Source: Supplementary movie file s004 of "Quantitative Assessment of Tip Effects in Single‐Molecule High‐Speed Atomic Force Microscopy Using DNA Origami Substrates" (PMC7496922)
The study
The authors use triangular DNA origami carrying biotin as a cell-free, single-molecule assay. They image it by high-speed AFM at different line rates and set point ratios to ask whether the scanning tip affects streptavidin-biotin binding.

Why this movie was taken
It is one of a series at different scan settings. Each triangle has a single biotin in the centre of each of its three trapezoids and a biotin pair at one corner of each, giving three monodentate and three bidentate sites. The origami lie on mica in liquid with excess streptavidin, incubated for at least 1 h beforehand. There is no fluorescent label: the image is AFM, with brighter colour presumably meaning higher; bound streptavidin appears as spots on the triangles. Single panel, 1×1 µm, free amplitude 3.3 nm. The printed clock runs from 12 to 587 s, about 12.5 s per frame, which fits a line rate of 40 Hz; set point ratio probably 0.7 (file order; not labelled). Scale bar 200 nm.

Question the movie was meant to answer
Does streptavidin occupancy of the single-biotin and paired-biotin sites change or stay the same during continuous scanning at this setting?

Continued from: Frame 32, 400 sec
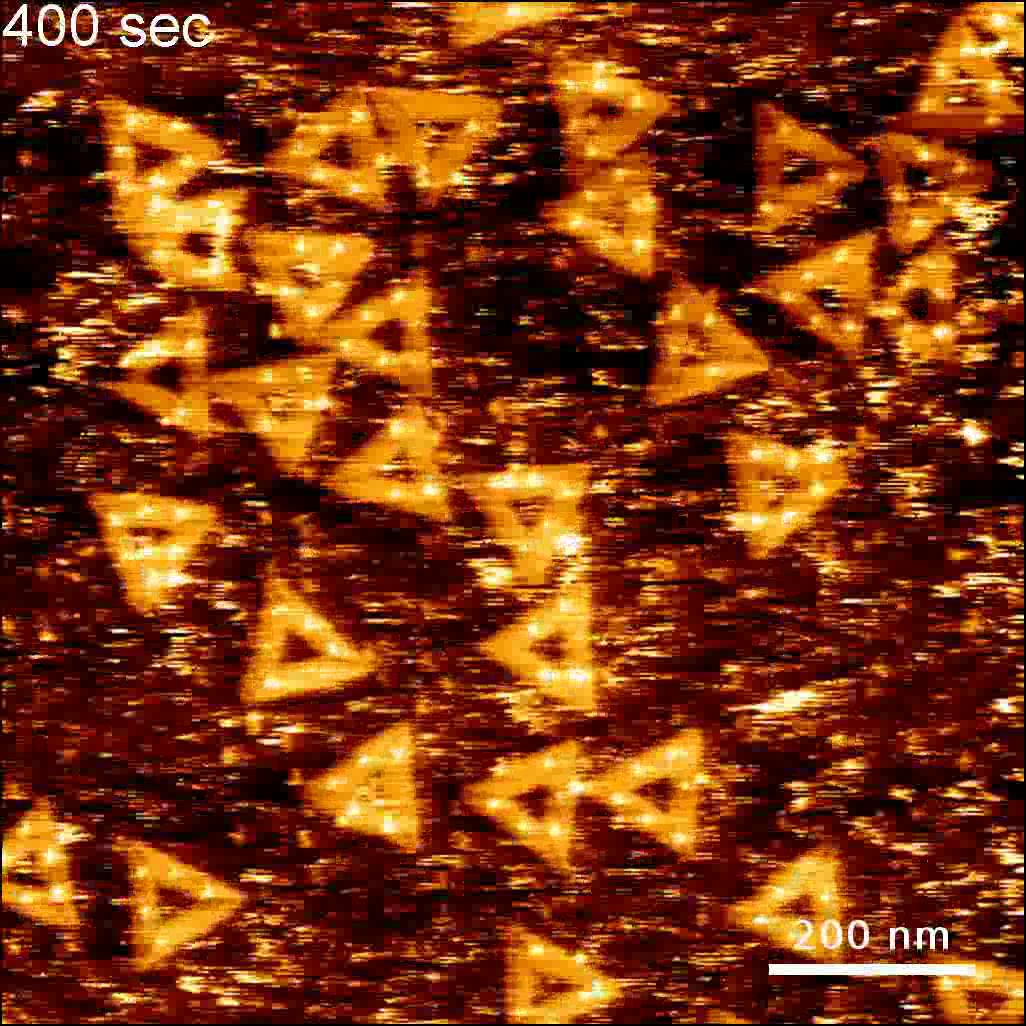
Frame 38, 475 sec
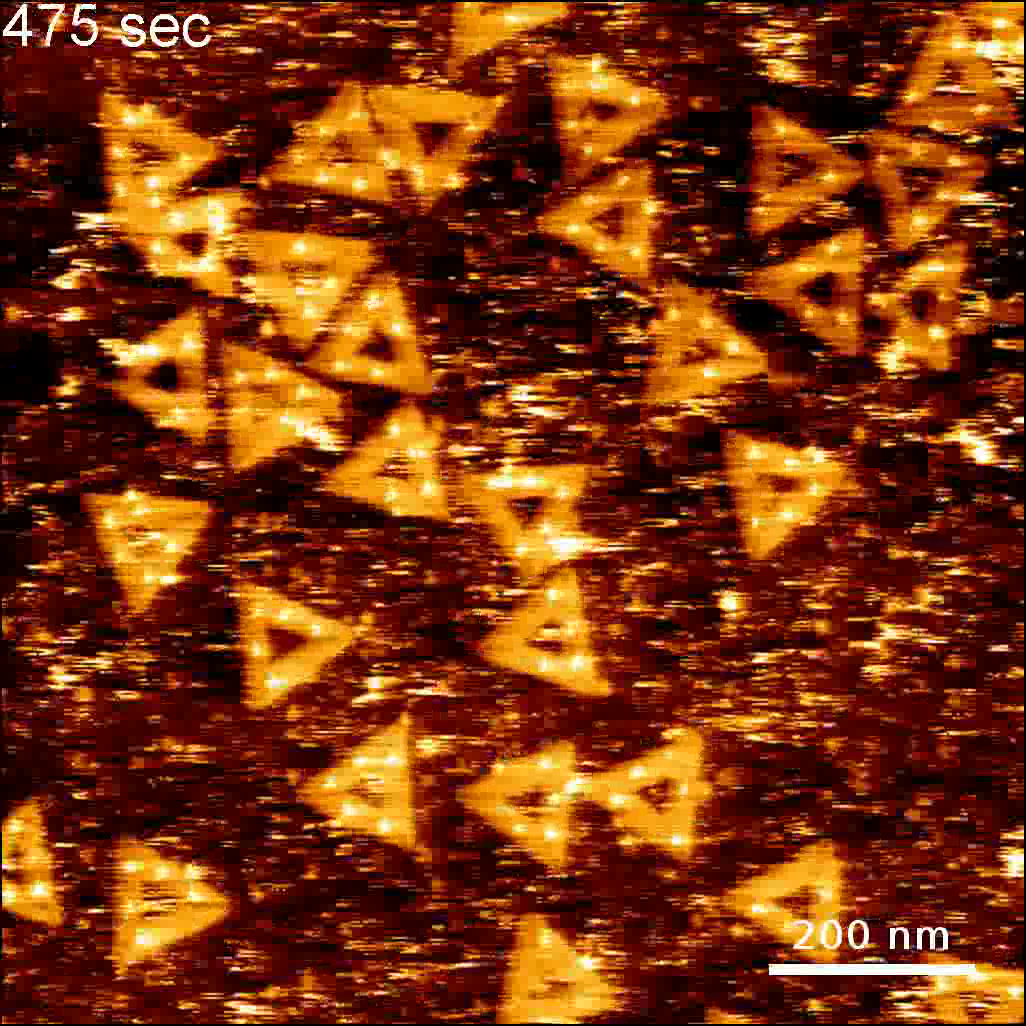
Single-biotin occupancy falls to its lowest yet: about 37 of 57 scorable single sites carry streptavidin at 475 s, against 48 at the start, while 45 paired sites are filled against 48. The lower-arm centre of the six-spot triangle stays bare through the interval, as does the left-arm single site of the upper-central triangle, and the triangle below the cluster loses a single site on its upper-left arm at 462 s. Exchange runs both ways: the six-spot triangle's left-arm site refills at 450 s and the corner pair at the left edge of the upper-right group at 425 s. Greater loss at single sites is what weaker anchorage would give, whether by tip force or spontaneous release.

Mica contacts slip strongly. In the upper-left group, the lower downward-pointing triangle turns clockwise by 35–40°, mainly by 437 s, while the neighbour above its right side turns about 15° anticlockwise, so neighbours part. The six-spot triangle jumps about 15° anticlockwise between 412 and 425 s. The triangle below the cluster turns back by 450 s to the orientation it left at 337 s. Opposite turns rule out drift, though not tip pushing.

The cluster thins at 462 s to a few separate spots on its arm and is massed again by 475 s, which fits loosely adsorbed protein being swept off or exchanged.

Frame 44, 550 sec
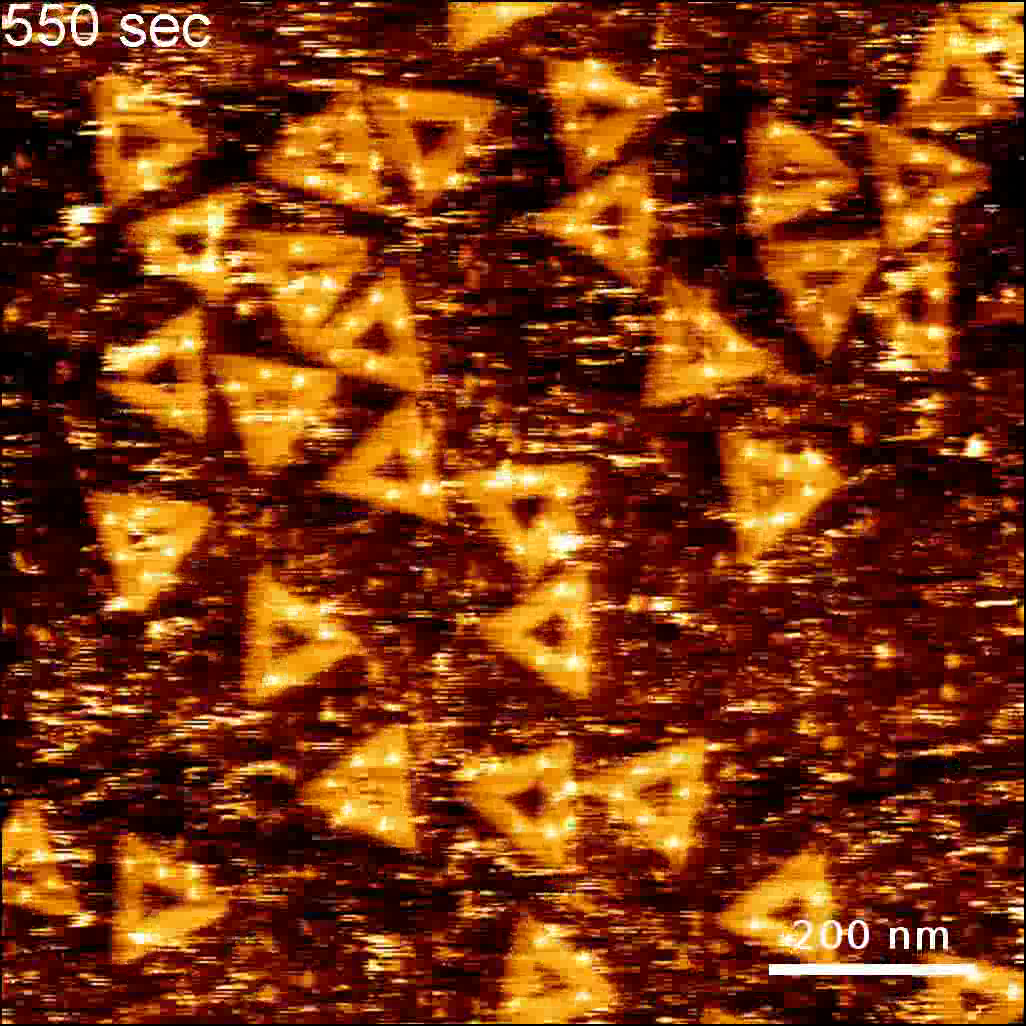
Single-biotin sites remain less filled than at the start, with exchange still running, while mica contacts keep failing abruptly. At 550 s about 40 of 57 scorable single sites and 42 paired sites carry streptavidin. The lower-arm centre of the six-spot triangle and the upper-left-arm site of the triangle below the cluster stay bare throughout. A single site on the lower arm of the close pair's right triangle refills at 537 s, while the pair site near the outer tip of its left triangle, newly emptied at 475 s, stays bare.

In the upper-right group, the left-pointing triangle holds its orientation until 525 s, then turns roughly 23° clockwise by 537 s and stays there at 550 s, its flat edge now against the triangle above. Several cation bridges probably released within one scan before new ones caught. Several of its spots, especially those near two corners, travel with it, though others are faint, so the jump did not strip the protein wholesale. In the upper-left group, the triangle that swung clockwise earlier turns back anticlockwise by about 15–20°.

The triangle right of centre scarcely turns and keeps recurrent spots on its upper and lower-right arms. A compact bright patch on bare mica beyond it also lasts through the scans, so persistence alone does not prove biotin binding; recurrence at fixed sites on an arm is better evidence. The cluster still masks some sites.

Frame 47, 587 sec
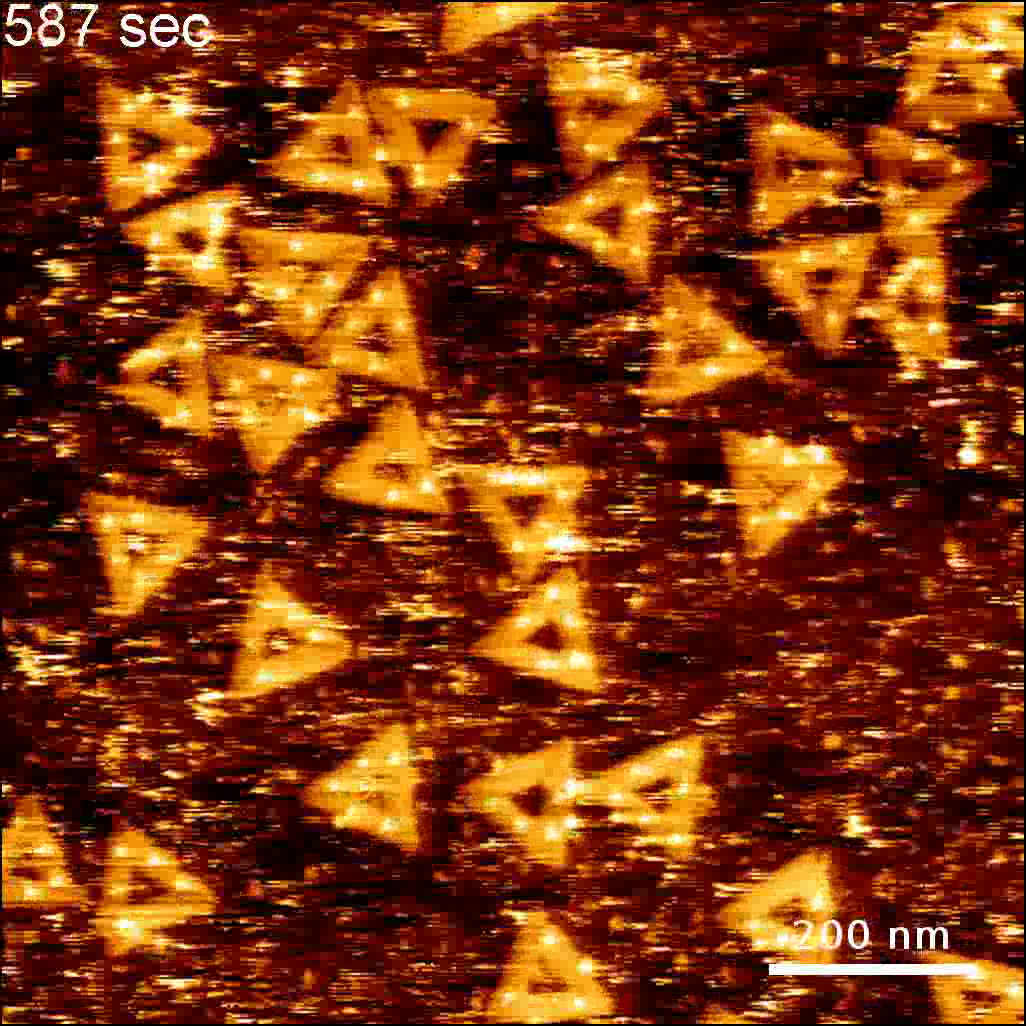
Streptavidin ends the movie with a modest net loss and continuing exchange: about 43 of 57 scorable single sites and 43 of 57 paired sites are filled, against 48 of each at the start. The triangle below the cluster regains the single site on its upper-left arm at 562 s, while the close pair's left triangle loses a corner-pair spot on its upper arm at 575 s. On the six-spot triangle the lower-arm centre is still bare, as it has been since 400 s, while spots on the upper arm and near the right tip stand out. The raised spot in its central opening at 587 s is off the designed sites and probably loose protein.

The mica contacts keep slipping. The six-spot triangle turns roughly 10° clockwise, mostly after 562 s, while the triangle below the cluster turns about 12° the other way, so cation bridges are still yielding individually. In the upper-right group, the recently rotated triangle eases slightly anticlockwise, with spots along its arms.

Material covering the lower-centre triangle's top corner at 575 s is gone by 587 s. Over ten minutes, most biotin-held protein outlasts adsorbed protein, but some does not, and refilling from excess streptavidin hides part of the turnover. The cluster still masks some sites.

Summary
Each DNA origami triangle displays three single biotins and three biotin pairs, and streptavidin occupies these sites as compact raised spots. Binding was already advanced at 12 s, consistent with the earlier incubation. Most spots recurred to 587 s, but many sites changed. Of 114 sites followed on 19 triangles, 59 were filled almost throughout, 13 almost never, and about 40 emptied or refilled for a minute or more. Free biotin bonds last days in other work, so this turnover needs a further cause, such as tip force, weak linkers or missing strands.

Contacts between DNA and mica were also labile. Triangles kept their shape but turned independently: an upper-left triangle by about 40° between 50 and 100 s, the six-spot triangle by about 15° between 175 and 187 s, and an upper-right triangle by about 23° between 525 and 537 s. Cation bridges probably broke and re-formed, by thermal motion or tip pushing. Poorly bridged origami are known to be mobile and easily displaced after adsorption (PMC8399889).

Loosely adsorbed material, probably protein, was the most mobile. It covered and exposed arms between scans, and the cluster near the centre thinned at 462 s and was massed again by 475 s.

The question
Occupancy does not stay strictly the same. Filled single-biotin sites fall from about 84% in the first minute to 73% in the last, with a low of about 67% between 400 and 550 s; the fall exceeds the scatter between triangles. Paired sites go from about 83% to 75%, within that scatter. Both classes exchange: 21 lasting losses and 16 gains at single sites, 22 and 17 at paired sites. The six-spot triangle shows one clear loss, its lower-arm single site, bare from 400 s to the end; the close pair's left triangle shows a paired site that empties at 125 s, refills at 362 s and empties again at 475 s.

So the movie shows a modest net loss, better supported at single sites. This agrees in direction with faster imaging of other origami, where single-biotin sites lost about 40% and paired sites at most 10%, and the scanning tip was held responsible (PMC11475364). Here the steady spots also lose some contrast, so part of the fall may be detection, and refilling hides some losses. Attributing the loss to the tip requires the other scan settings.

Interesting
First, sites stay empty for one scan to several minutes before refilling, although streptavidin is in excess. Slow refilling may mean hidden linkers or competition from adsorbed protein; a vacancy of one or two scans could instead be a protein swinging under the tip. I am fairly sure of the long vacancies, not of their cause. Changing streptavidin concentration, or pausing scanning, would separate rebinding from tip-driven loss.

Second, triangles rotate in jumps, pauses and reversals. The one below the cluster moves between the same two orientations, about 12° apart, at 337, 450, 550 and 562 s, which suggests two preferred sets of mica contacts. The jumps are clear, their cause is not. Varying magnesium or sodium, scan angle and tapping force would separate adhesion from tip pushing.

Third, the close pair near the bottom stays corner-to-arm from 12 to 587 s and scarcely turns while other contacts open, with raised material at the contact. One streptavidin may bridge biotins on both triangles. I am only moderately suspicious, since crowding could suffice. Origami without biotin, or monovalent streptavidin, should abolish a true bridge.

Fourth, raised material sometimes occupies the central openings, where no biotin was designed. It fills the far-left triangle's opening until about 375 s and then partly clears, and appears in the six-spot triangle's opening at 225 and 587 s. The opening may briefly trap protein on mica, but scan noise could look similar. Biotin-blocked streptavidin and protein-free controls would test this.

